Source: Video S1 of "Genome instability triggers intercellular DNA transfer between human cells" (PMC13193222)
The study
The authors disturb chromosome segregation or damage DNA in cultured human cells, so that some nuclear DNA ends up in the cytoplasm, and use live imaging to ask what becomes of this DNA and whether it matters for nearby cells.

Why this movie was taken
It is an early live-imaging observation in hTERT-immortalized, diploid human retinal pigment epithelial (RPE-1) cells. The cells were treated with inhibitors of CENP-E and Mps1, which cause chromosome segregation errors in mitosis. Red is SiR-DNA, a live dye for double-stranded DNA; grey is the DIC transmitted-light image showing cell outlines. There is one panel, with red overlaid on grey. The cells are free to migrate (no cytochalasin D, judging from the text and the spread cells). Methods: 20x objective, maximum projection of 7 planes 0.5 µm apart, one image every 5 min; the printed clock runs from 0 to 195 min. A white arrowhead added by the authors marks SiR-DNA-labelled material to follow. The scale bar is probably 50 µm (from the matching figure; not printed in the movie).

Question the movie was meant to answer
Where does DNA-stained material outside the main nuclei go over time, as cells move and meet their neighbours?

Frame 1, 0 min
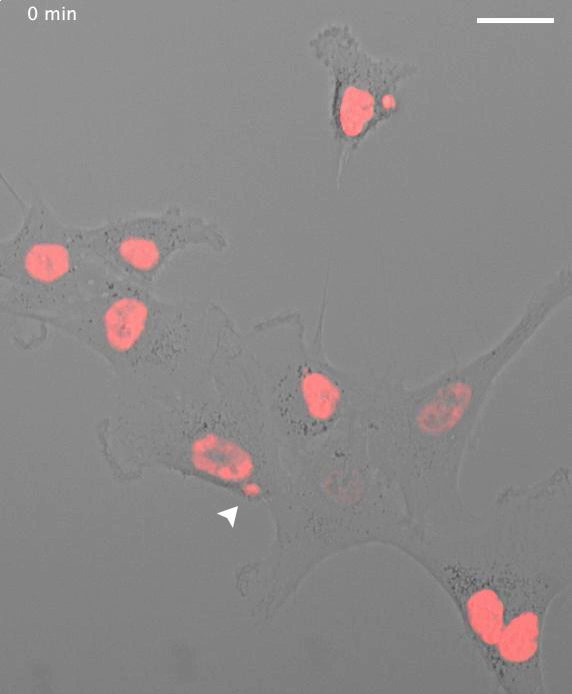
RPE-1 cells normally divide only once every chromosome is attached to the spindle: the motor CENP-E carries stragglers from the poles to the metaphase plate, and the kinase Mps1 holds back anaphase until attachment is complete. With both inhibited, cells enter anaphase with misplaced chromosomes, and those left outside the main mass typically gather their own envelope as micronuclei, which in other work are often fragile. The movie asks where such DNA goes as these motile cells meet and part.

No cell is in mitosis here; the errors probably date from earlier divisions. The isolated cell carries a compact SiR-DNA body beside its nucleus, most likely a micronucleus. The arrowheaded body lies just off the tip of another nucleus, at the cell's edge where it meets a neighbour; a micronucleus is likely, but SiR-DNA shows neither envelope nor whether a thin bridge remains. A further cell has two abutting nuclei or lobes, consistent with failed division or missegregation. Two nuclei stain weakly, probably through differing dye uptake or retention, so brightness is a poor measure of DNA content.

The cells are spread, with ruffled lamellae and thin trailing processes, as expected of migrating cells. The central group touches or overlaps, while the micronucleated cell above stands apart.

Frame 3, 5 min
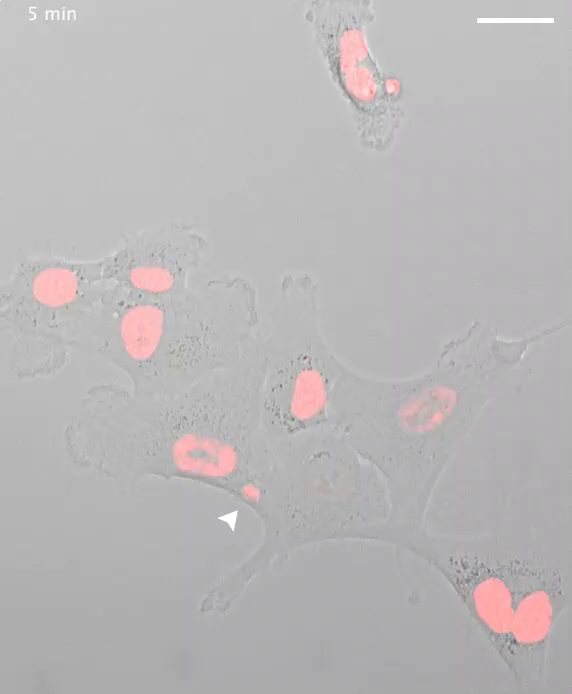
The arrowheaded cell is migrating away from its neighbour, and its nucleus moves forward without the small DNA body. The broad lamella opposite the body has advanced and the nucleus has shifted the same way, while the body has barely moved, so a clear gap now separates the two. Migrating cells generally move the nucleus by cytoskeletal forces coupled to its envelope; this body may be poorly coupled, or held back by adhesion or by the neighbour. No SiR-DNA bridge crosses the gap, though a very thin one could escape detection. The body sits at the cell's rear, at the contact, and DIC cannot show which cell contains it.

The isolated cell offers a contrast: it has moved much farther, replaced its thin tail with a ruffled lamella and deformed its nucleus, yet its micronucleus has travelled along. Being left behind is therefore not inevitable for such bodies. The paler DNA matches the brighter DIC background, so it does not indicate DNA loss.

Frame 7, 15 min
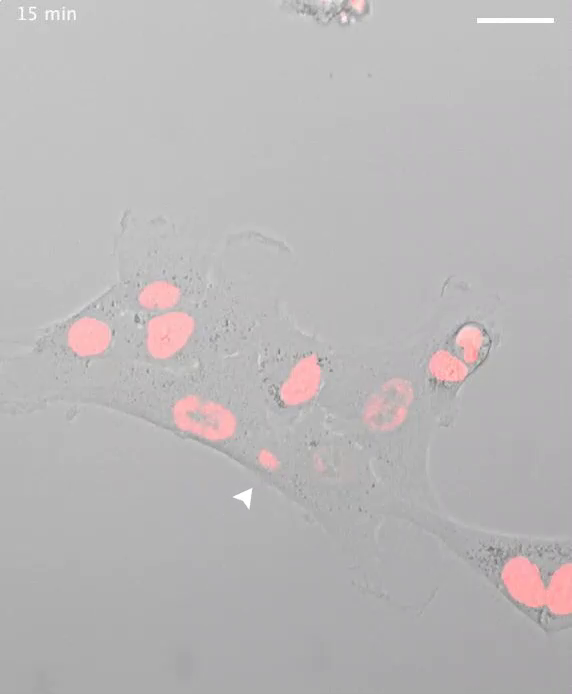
The arrowheaded DNA body is now being carried away from its apparent parent nucleus and toward the weakly stained neighbour. Both have shifted inward with the group's straightening free edge, but the body has also moved sideways along it, so the gap keeps widening even though the nucleus has stopped advancing toward its lamella. This corrects the earlier picture of a body simply left behind: something now displaces it, perhaps cytoplasm or membrane pulled along by the neighbour. The body stays compact, and its owner remains uncertain because the cell border is not resolved here.

The cells remodel quickly around it. The long process beneath the body has retracted, straightening the edge probably under actomyosin tension, and a new lamella has spread nearby. At the opposite side a rounded cell with two DNA masses has arrived where a thin process lay, and is already elongating and ruffling; it is probably that process's owner, reeled in by contraction. The isolated cell is leaving view with its extranuclear DNA, which appeared as two small bodies.

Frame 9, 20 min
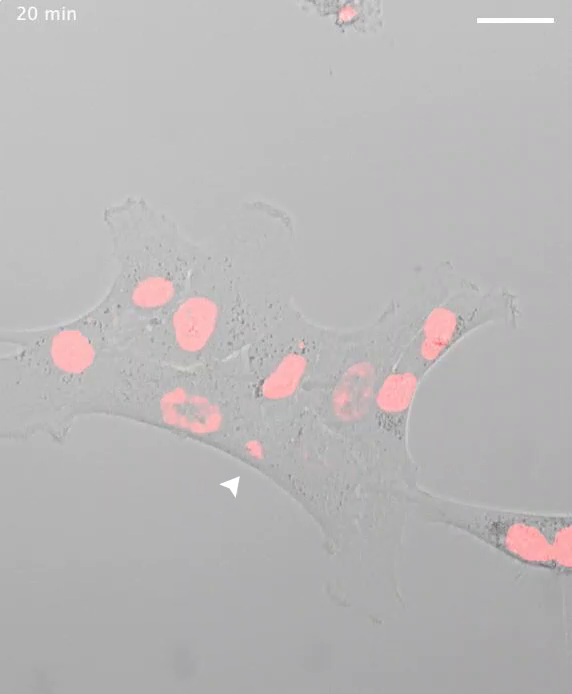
The arrowheaded DNA body and its apparent parent nucleus now move together, so their separation has stopped widening. The weakly stained neighbour nucleus and other nearby nuclei shift the same way, suggesting that the body is carried in a group-wide displacement, probably driven by contraction and cell pulling, rather than drawn specifically to the neighbour as I suggested at 15 min. The body looks more irregular, but whether it is deforming, turning or breaking up is unclear; its owner remains unknown.

The rounded, two-mass cell has flattened into the group and put out ruffles. Its DNA masses are now far apart, with a faint line between them that may be a cell border, so they probably belong to two cells. The lower nucleus travelled about 18 µm in 5 min (taking the bar as 25 µm, which makes the nuclei a plausible 14-20 µm long; at 50 µm they would be far too large), faster than typical RPE-1 crawling, so stored tension probably helped pull it.

A tiny SiR-DNA dot now lies off the central nucleus's tip; it may be new or a previously overlapping micronucleus.

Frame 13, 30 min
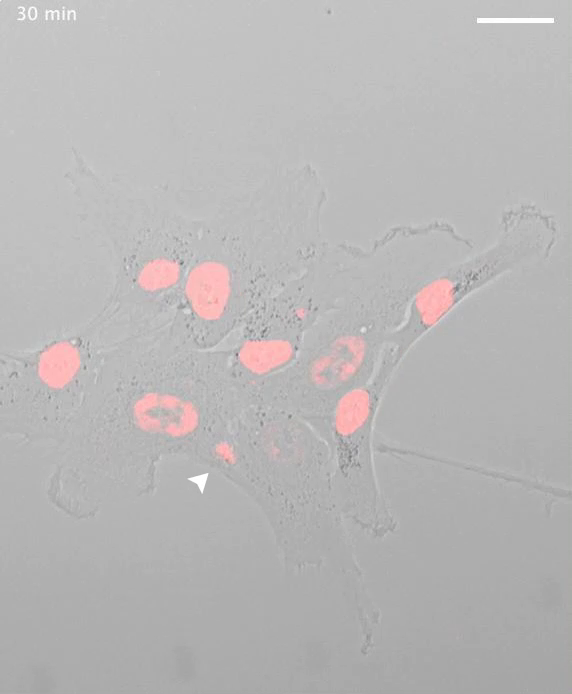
The group is recoiling and loosening, and the arrowheaded DNA body is carried with it rather than transferred. Over 10 min the body, its apparent parent nucleus and the very weakly stained nucleus on its other side all shift about 8-11 µm the same way, mostly in the first 5 min, and nearly keep their spacing. This supports bulk displacement. Meanwhile the cell with paired nuclei crawls out of view the opposite way, leaving a thin tether, so easing of its pull probably contributed.

The body stays ragged but coherent, without visible fragmentation. The central cell's border now curves beneath its nucleus, between it and the body, making that cell an unlikely owner; the two flanking cells remain candidates, as no border between them is resolved.

The tiny DNA dot moves away from the central nucleus as that nucleus turns, but stays among its cell's granules, so it is probably a separate micronucleus. The two cells that arrived together are separating, with clear borders, confirming they are two. New lamellae spread around the group's margins.

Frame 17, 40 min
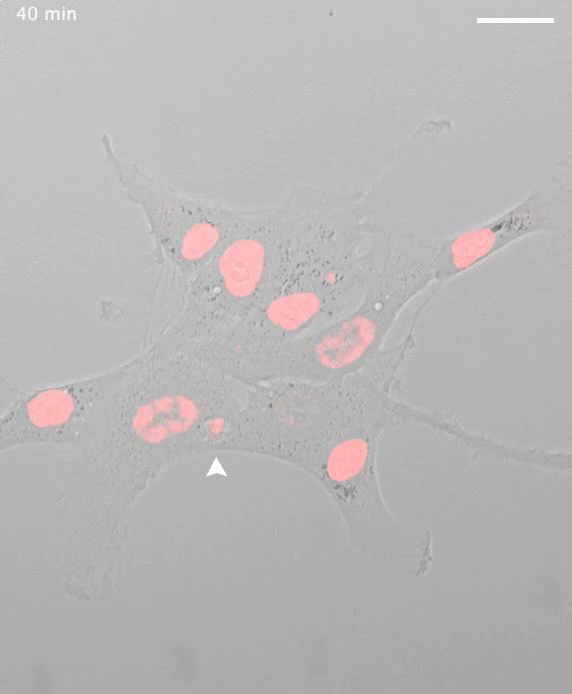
The group is being pulled apart into two rows, and the arrowheaded DNA body no longer moves as part of one bulk displacement. The weakly stained cell has withdrawn its long process and its nucleus has shifted about 12 µm inward. The body also moves inward by about 10 µm, while its apparent parent nucleus barely moves. The body therefore ends closer to that nucleus and farther from the weakly stained one, which weakens both a transfer toward that neighbour and my 30 min view that the three simply travel together.

The free edge beneath the body has drawn up into a smooth arc between two cell legs, as expected of a contractile edge under tension. Cytoplasm or membrane drawn in with it probably carried the body. The body looks more compact, though turning could explain this, and its owner is still unresolved.

The upper cells move the opposite way from the outer nuclei of the lower row, and a border now shows between the rows. The central cell's small DNA dot travels with its nucleus, supporting a micronucleus inside that cell.

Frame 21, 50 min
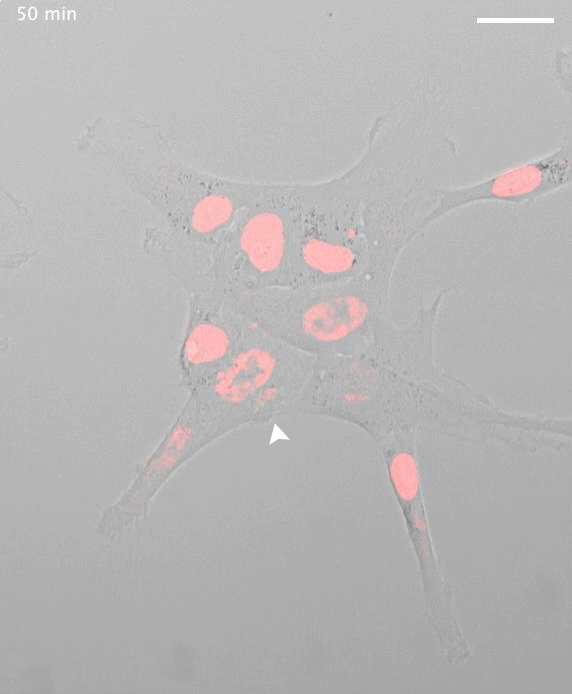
The outermost cell of the lower row loses its far attachment and snaps inward, driving the arrowheaded DNA body and its apparent parent nucleus together. That cell's nucleus travels roughly 40 µm in the first 5 min, leaving thin trailing strands: elastic recoil rather than crawling. The parent nucleus is displaced farther than the body, about 30 against 20 µm, and nearly touches it, then turns as the body follows. A border now shows between the body and the weakly stained cell, placing the body on the parent's side. This favours the parent cell as owner and weakens my suggestion that the neighbour was carrying it.

The body looks fainter and more elongated; thinning or unpacking is possible, but tilting or leaving the shallow focal stack could look the same.

Patchy SiR-DNA signal appears in both legs as they narrow. In the leg on the recoiled cell's side it first forms a streak about 30 µm long, then by 50 min gathers into roughly 18 µm, as a weakly stained nucleus relaxing after stretch might. Thicker cytoplasm with background dye, or dispersed DNA, cannot be excluded, but no DNA body is seen moving there.

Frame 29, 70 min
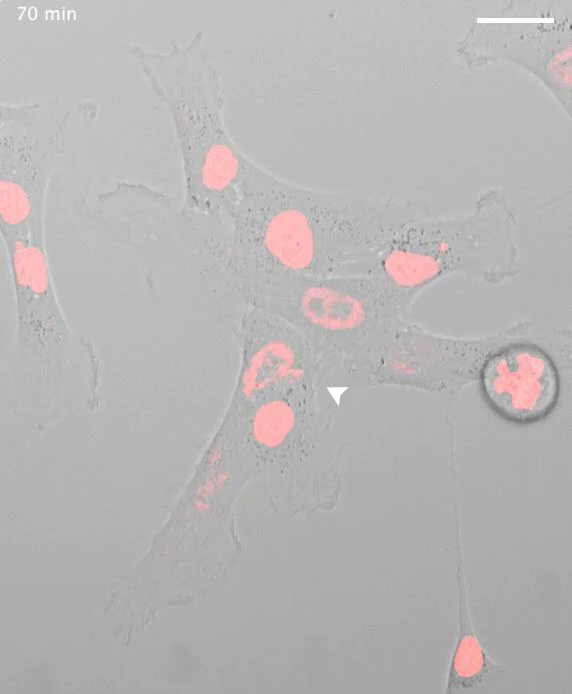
The arrowheaded DNA body is brought back against its apparent parent nucleus as the recoiled neighbour squeezes past. That neighbour's nucleus first overlaps the parent nucleus, then slides to its other side, while a new lamella spreads from the free edge below, probably the neighbour's. The body reappears compact and bright by 55 min, so its earlier fading was more likely tilt or focus than unpacking. By 70 min it touches or overlaps the parent nucleus; the projection cannot show fusion, and overlapping cytoplasm keeps ownership provisional.

The patchy signal persists as the remaining leg spreads, and at 60 min forms an oval much like the group's other weakly stained nucleus, which favours a stretched, weakly stained nucleus over background from thick cytoplasm.

The other leg's cell moves off roughly 60 µm in 20 min on a thinning tether, its nucleus narrowing, then rounding. A rounded cell about 25 µm across with irregular condensed chromosomes arrives beside the group by 70 min, probably in prometaphase, though misalignment cannot be judged yet.

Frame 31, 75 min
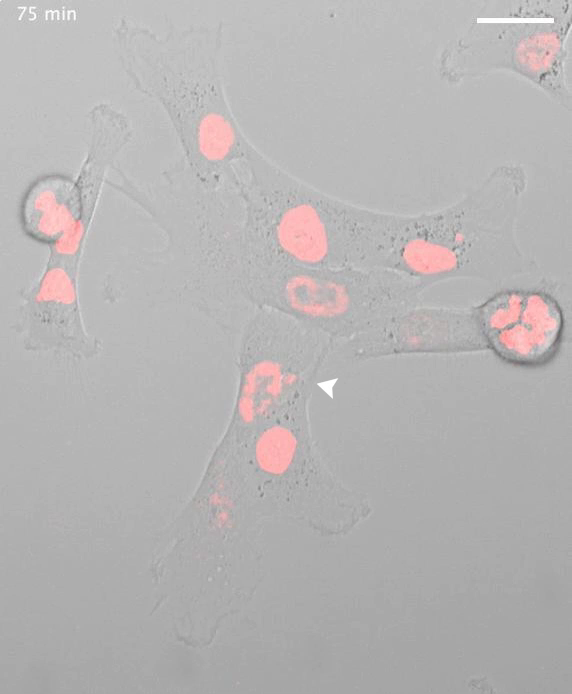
The arrowheaded DNA body and its apparent parent nucleus travel together behind the recoiled neighbour's nucleus, which moves about 8 µm in the same direction. The body stays about 10 µm from the parent's centre while its distance from the neighbour's nucleus grows by about 5 µm, so the body keeps company with the parent, which favours shared ownership. A narrow gap again shows between body and nucleus, so their contact at 70 min was probably transient or only overlap, not fusion. The cell edge beside the body has drawn into a smooth arc, as expected of cortical tension.

The rounded mitotic cell and the process it sits against have swung about 18 µm toward the upper row; the departing cell's tether is no longer seen, so release of its pull may have contributed. The chromosomes of the mitotic cell, a many-armed mass at 70 min, now form three clumps parted by a Y-shaped gap. This suggests multipolar anaphase, though a disorganised prometaphase is possible.

A second rounded cell with clumped chromosomes, probably arriving from outside the view, overlaps the cell or cells with the two interphase nuclei. The central cell's micronucleus keeps pace with its nucleus.

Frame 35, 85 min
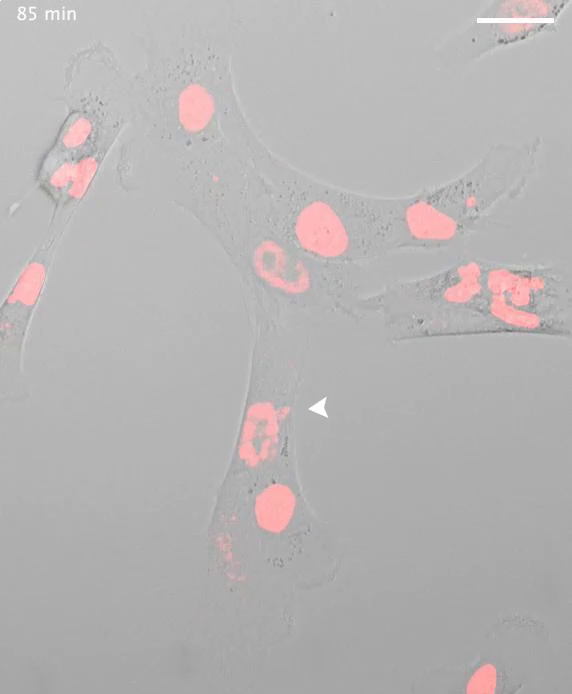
The cell with the three-part chromosome mass leaves mitosis with its DNA badly partitioned. By 80 min it has flattened while its clumps are still joined or overlapping, and by 85 min one lobed mass lies apart from an irregular cluster with no cleavage furrow resolved. This supports multipolar or disordered anaphase; in other cells, overriding the checkpoint with an Mps1 inhibitor forces anaphase despite unaligned chromosomes (PMC4673239). Cytokinesis may have failed, though the view cuts off part of the cell. The other rounded cell splits its chromatin into two masses within 5 min and is spreading by 85 min, while a neighbouring interphase cell pulls away on thin strands.

The arrowheaded DNA body travels about 12 µm with its apparent parent nucleus, away from the upper row, and lies against its trailing side. Keeping company while the cytoplasm toward that row stretches into a neck again favours shared ownership; touching cannot establish fusion. The recoiled neighbour's nucleus moves farther ahead.

A small SiR-DNA dot is now clear in the upper row, possibly a micronucleus previously out of focus.

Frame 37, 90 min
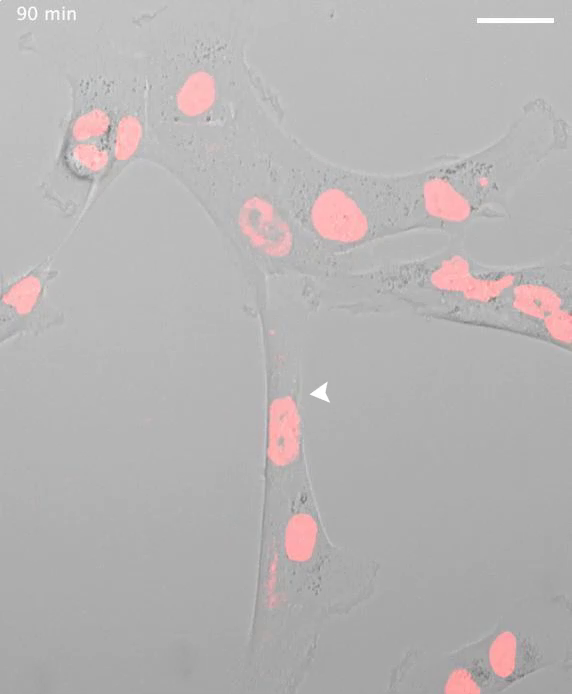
The shared strap of cytoplasm is stretching under tension, and the arrowheaded DNA body can no longer be told apart from its apparent parent nucleus. The strap narrows while the recoiled neighbour's nucleus moves toward the far lamella, widening the gap between the two nuclei's centres from roughly 25 to 35 µm. The parent nucleus slims to fit, and the patchy, stretched nucleus is drawn into a thin streak, as lateral squeezing would produce. The body probably lies over or under the parent nucleus; fusion cannot be inferred. Tiny SiR-DNA specks sit in the neck behind it. A faint one was there at 85 min while the body was still distinct, so they need not all be its fragments.

The disordered mitotic cell elongates to meet the upper row. Its chromatin regroups into lobed masses, one tapering toward the next, perhaps a chromatin bridge. The other dividing cell's two daughter masses are rounding into nuclei, and an interphase nucleus that overlapped them now lies apart.

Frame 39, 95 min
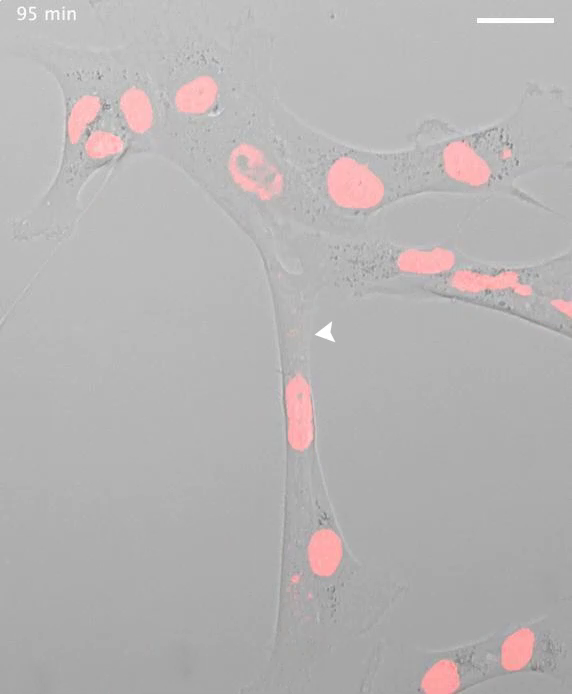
The strap is being stretched from both ends, and the arrowheaded DNA now appears in its neck as a faint speck, roughly 13 µm behind the apparent parent nucleus. The upper row retracts by about 12-18 µm, probably under actomyosin tension; the parent nucleus follows more slowly and slims further, while the recoiled neighbour's nucleus moves away, so the two nuclei now lie about 45 µm apart. If the authors' tracking is right, the body has parted from the parent nucleus, correcting my suggestion of overlap or at least making it brief. Its dimness could reflect thinning, breakup or focus.

The patchy streak near the neighbour has become a few dots. That weakens my stretched-nucleus reading and favours extranuclear DNA, perhaps fragmented, although focus matters here too.

In the disordered mitotic cell, one chromatin mass is now smooth and bean-shaped, while the next stays irregular with a small bud. This fits uneven nuclear reassembly, with a micronucleus possible. The other division's daughters flatten and spread, their nuclei now smooth.

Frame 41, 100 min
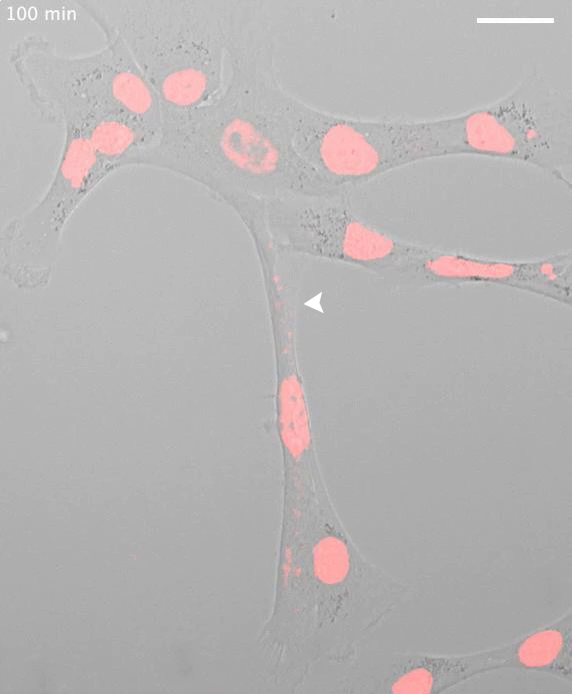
The arrowheaded DNA now looks strung out along the stretching neck, rather than remaining one body. A row of at least five SiR-DNA specks runs from about 8 to 40 µm behind the apparent parent nucleus, where only a faint speck or two could be seen at 95 min. The upper row retracts about 8-11 µm more while the parent nucleus barely moves, so tension probably draws the material out along the strap. This favours breakup over simple loss of focus, though thinning could also bring existing specks into the shallow stack, and dye held in vesicles cannot be excluded. The specks together show only about a quarter to a third of the compact body's earlier signal, so much of it is unaccounted for here.

The parent nucleus becomes tapered and mottled, with more weakly stained patches. Squeezing could rearrange chromatin this way, or even rupture the envelope and release DNA, but no leak is visible. Specks also line up ahead of it, toward the neighbour's dots, so DNA may come from more than one source.

In the disordered mitotic cell, two masses have smoothed into nuclei; a small separate fragment, probably the earlier bud, looks like a new micronucleus. The granule-rich end of that cell, ahead of the nearer nucleus, now reaches the strap's upper end.

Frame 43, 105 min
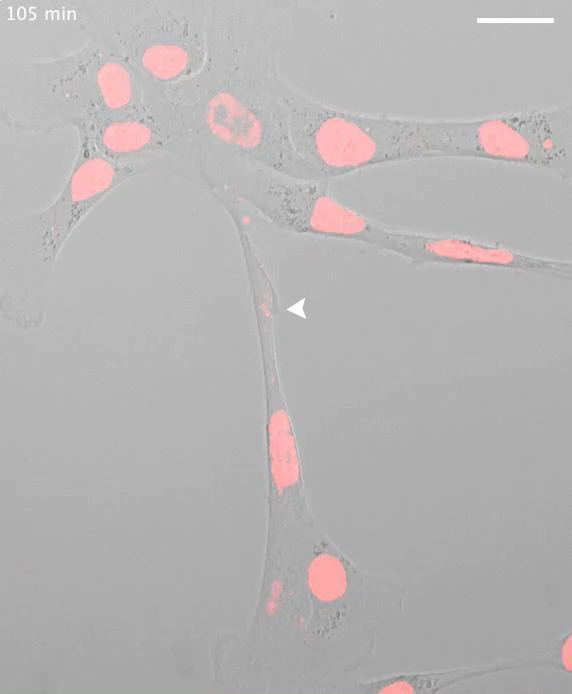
The stretching neck is now spreading the DNA toward two separate ends. The upper row retracts another 10 µm while the apparent parent nucleus moves about 12 µm the other way, leaving the arrowheaded specks roughly 32 µm behind that nucleus's trailing tip. These specks sit clustered in a small swelling of the thinned neck, and a brighter dot lies where the neck joins the upper cells, having moved about as that row did, if it is the topmost earlier speck. Retracting cytoplasm therefore probably carries the DNA passively, and some may end up beside the upper cells. These now include the granule-rich cell from the disordered mitosis, which has moved up against the neck. Whether the DNA has crossed into one of them or lies in the parent cell's tail is not resolved.

The parent nucleus looks less mottled, which weakens the idea of rupture at 100 min. The scattered dots near the recoiled neighbour now form a few rounder bodies, so regrouping or focus affects how fragmented DNA appears. The separate fragment beside the elongated nucleus is no longer visible, so it cannot be confirmed as a micronucleus.

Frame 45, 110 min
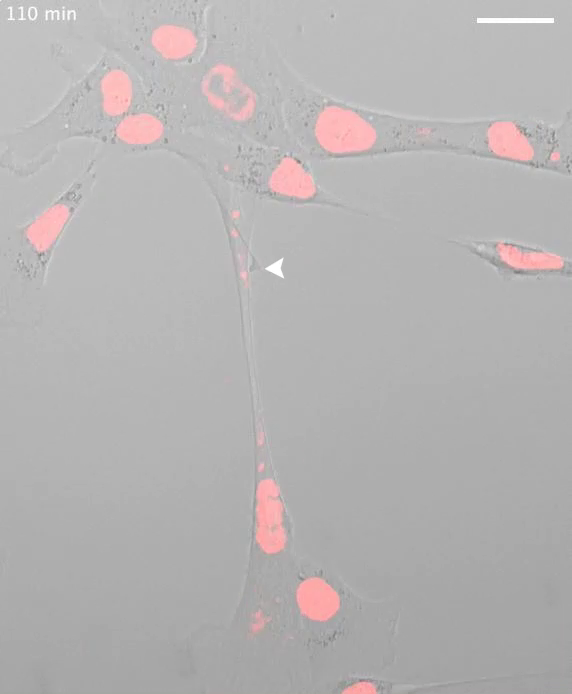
The stretched strap gives way toward the parent cell's end: the apparent parent nucleus slides about 22 µm toward the recoiled neighbour, while the arrowheaded specks travel about 12 µm with the retracting upper row. Their separation roughly doubles to about 65 µm, and the neck between them thins to a thread without visible SiR-DNA. Both nucleus and specks move with the cytoplasm at their own end, supporting passive partition by tension. Two specks trail just behind the nucleus, so some extranuclear DNA, whatever its source, stays at that end. The thread persists, so neither scission nor transfer is established.

The parent nucleus closes to about 30 µm from the neighbour's nucleus and shows notches and pale clefts. Folding after squeezing is likely; rupture is possible but unproven. The bodies near the neighbour again look irregular, so their shape remains unreliable.

The two nuclei left by the disordered mitosis separate: each shifts roughly 20 µm, leaving pointed tails, consistent with recoil after a connection is lost. The elongated one's cell moves off, while its granule-rich companion is brought to the strap's upper end, beside the DNA-bearing neck.

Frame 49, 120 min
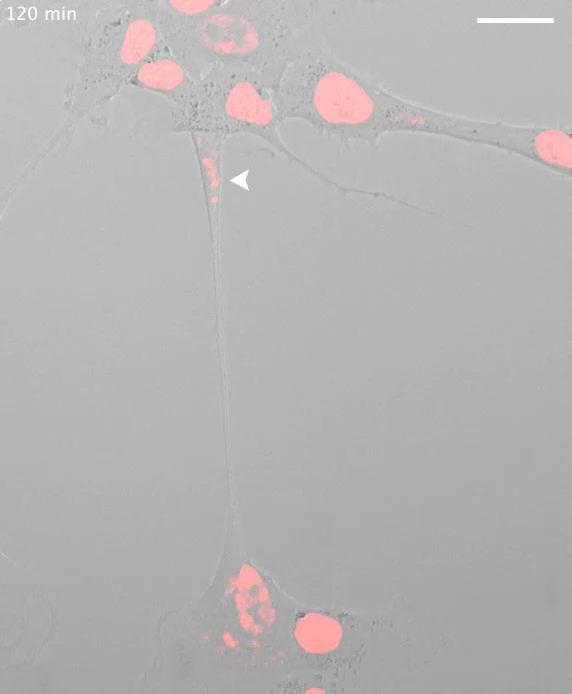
The strap is now dividing the extranuclear DNA from its apparent parent nucleus. The arrowheaded specks travel about 25 µm with the retracting upper cells, while the nucleus slides about 27 µm the opposite way, so roughly 115 µm of thread without visible SiR-DNA separates them. Rather than spreading further, the specks gather into a brighter, curved row in the strap's short funnel, probably as cytoplasm drains out of the thinning thread and pools at its ends. Their combined signal is again close to that of the compact body before 40 min, which fits the same DNA coming back together or into focus. The two specks that trailed the nucleus also move toward their own end.

The upper cell against the funnel is the granule-rich one that came out of the disordered mitosis, so a possible recipient has probably missegregated DNA of its own. A cell edge crosses the top of the funnel, so the arrowheaded DNA appears to lie outside this cell's main body; with the thread intact, neither scission nor transfer is shown.

The parent nucleus leaves the strap and widens, but its chromatin is now clumped around pale holes, close to the scattered bodies. This revives rupture as a possibility. However, an upper-row nucleus outside the strap is also mottled, so squeezing need not be the cause, and partial focus could contribute to both.

